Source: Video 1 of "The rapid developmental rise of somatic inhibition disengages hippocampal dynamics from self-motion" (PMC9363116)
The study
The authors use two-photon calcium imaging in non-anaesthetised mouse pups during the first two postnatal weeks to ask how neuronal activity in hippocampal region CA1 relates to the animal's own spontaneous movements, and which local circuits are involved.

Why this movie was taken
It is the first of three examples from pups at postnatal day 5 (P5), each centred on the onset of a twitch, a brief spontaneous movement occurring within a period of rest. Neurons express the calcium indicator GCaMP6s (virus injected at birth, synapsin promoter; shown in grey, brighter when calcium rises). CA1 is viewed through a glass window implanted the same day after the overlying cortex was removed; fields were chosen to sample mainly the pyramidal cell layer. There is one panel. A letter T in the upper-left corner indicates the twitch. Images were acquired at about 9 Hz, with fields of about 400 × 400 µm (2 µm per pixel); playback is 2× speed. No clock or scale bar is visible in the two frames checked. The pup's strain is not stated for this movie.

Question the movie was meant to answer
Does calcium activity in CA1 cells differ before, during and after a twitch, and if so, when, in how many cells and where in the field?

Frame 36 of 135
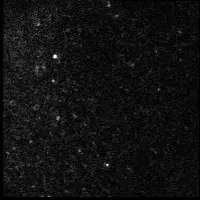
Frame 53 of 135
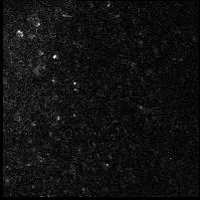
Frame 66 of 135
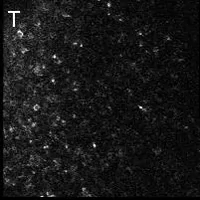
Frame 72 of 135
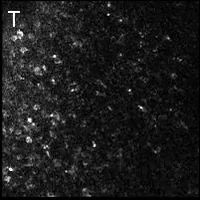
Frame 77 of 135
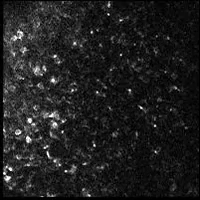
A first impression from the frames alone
CA1 recruitment begins before the twitch mark, in cells more than 200 µm apart. Seen: the ring and a compact neighbour are lit by frame 58, and several points plus the tapering cell by frame 61, all before the T. The field edge shifts by about 2 µm only slightly ahead of the T. Known: sensory feedback needs a delay after movement, and GCaMP6s rises slowly, so the underlying spikes are earlier still. Inference: the onset cannot all be feedback from the marked movement. It may reflect a motor or brainstem command copy, a hippocampal burst coinciding with the twitch, or movement that began earlier than scored.

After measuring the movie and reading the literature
Newborn hippocampus lights up just before marked twitch
In one recording from a five-day-old mouse pup, a small share of hippocampal cells (9 of 132 detected onsets) brighten in the half second before the frame marked as a twitch, but the recording cannot show whether the body was already moving.

First, what cannot be tested: no EMG, piezo or behaviour video accompanies this clip, so whether CA1 leads movement, rather than the mark, is open. The counts also weaken the claim beyond this clip: the lead exceeds resting activity in 1 of 3 P5 twitch movies.

Does the newborn hippocampus brighten before the marked twitch? Here, yes. Each real image lasts about 0.11 s and T appears at frame 62. All six traced early cells, selected for being early, rise at frames 51-60, and the tapering cell lies over 200 µm from the ring and the compact cell. Successive images share no noise, so later light is not smeared backwards. Of 132 detected onsets, 9 precede T; none of 20 rest windows holds as many, and allowing for one-pixel motion changes nothing.

The lead has two parts. Frames 59-60 hold six onsets, more than any of 23 rest windows. Frames 53-57, where the first reader placed the ring and compact cell, hold three, and 2 of 22 rest windows match that. The ring had been bright earlier with no mark. Those cells may be background.

At frame 59 the left image border, unchanged through 30 rest transitions, shifts by about 2 µm. This suggests, but does not show, that the pup was already moving. The other borders shift at rest as well, the bottom one also at frame 57, and the other P5 clips show no matching left shift. Scoring was manual from paw piezos or cameras, and the authors accept undetected movements.

The first reader is right that the marked movement cannot explain all of this by feedback: body stimulation takes about 188 ms to evoke a sharp wave in rat pups. A command copy fits poorly, since brainstem leads are 10-70 ms. A burst arising internally remains a serious rival; Video 2 has unmarked bursts as large, and Video 3 starts after T.

The paper says P5 activity follows movement and discusses anticipation only at P12. Some P5 averages, including twitch-only ones, creep up before onset, while the pooled P5-8 curves of Figure 3 are nearly flat. The nearest result is thus the paper's own averages; only the cell order in one clip is added.

Verdict: a real lead over the mark in this clip, most likely a late or incomplete movement score (45%) or background and burst activity (35%). Pre-movement build-up is not excluded.

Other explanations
1. Background activity or an internally generated burst that merges with the twitch (about 35%; the likeliest account of frames 51-57). For: frames 53-57 are matched by 2 of 22 rest windows; ring and (75,89) were bright earlier without a mark; Video 2 has unmarked bursts as large; early sharp waves can arise without movement. Against: in main frames 59-60 exceed all 23 rest windows and run on into the main event.
2. Slow build-up of excitability, or twitches in bouts (about 15%). For: the paper's P5 averages ramp for seconds before onset. Against: no earlier twitch is marked in this clip, and Video 3 shows no build-up at threshold 8.
3. Motor command copy (about 5%). Against: infant brainstem units lead twitches by 10-70 ms, under one image here; authors make the same objection for P12.
4. Artefact: smearing or display scaling rejected (cells start on different frames). In-plane shift does not make the counts. Z-motion from frame 59 is not excluded.

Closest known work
Nearest: PMC9363116 (source, opened): plots an average P5 rise before onset and discusses one at P12. Left as new: only the order of individual cells in one P5 clip, above rest in 1 of 3 clips.
PMC10217913 (passages opened): somatosensory stimulation evokes early sharp waves at about 188 ms in P5-6 rat; they can also arise without movement. Electrical recording, no twitch alignment.
PMC6281370 (passages opened): infant-rat brainstem units fire 10-70 ms before, or at, twitches. Same idea, other structures, shorter lead.
PMC11082381 (passages opened): entorhinal activity precedes early sharp waves, described as triggered by movements; mentions a reticulo-limbic route via septum as an alternative.
PMC2645543 (Karlsson 2006, startles and sharp waves): not in the open collection; may bear directly on order.

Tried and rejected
Running-average smear (none). Phase correlation of the registered interior (0.1 pixel or less, uninformative). T as a fixed symmetric window around onset: rejected, label lengths differ between movies. Border shift as a clean movement signal: only the left border of main is quiet at rest; right, top and bottom are not, in main or the other P5 clips. My earlier statement that no border moved near frame 57 was wrong: the bottom border did for one image. Significance of frames 53-57: rejected, 2 of 22 rest windows match. Repeat in Videos 2 and 3: not above rest. The detector does find the large later event in all three P5 clips.

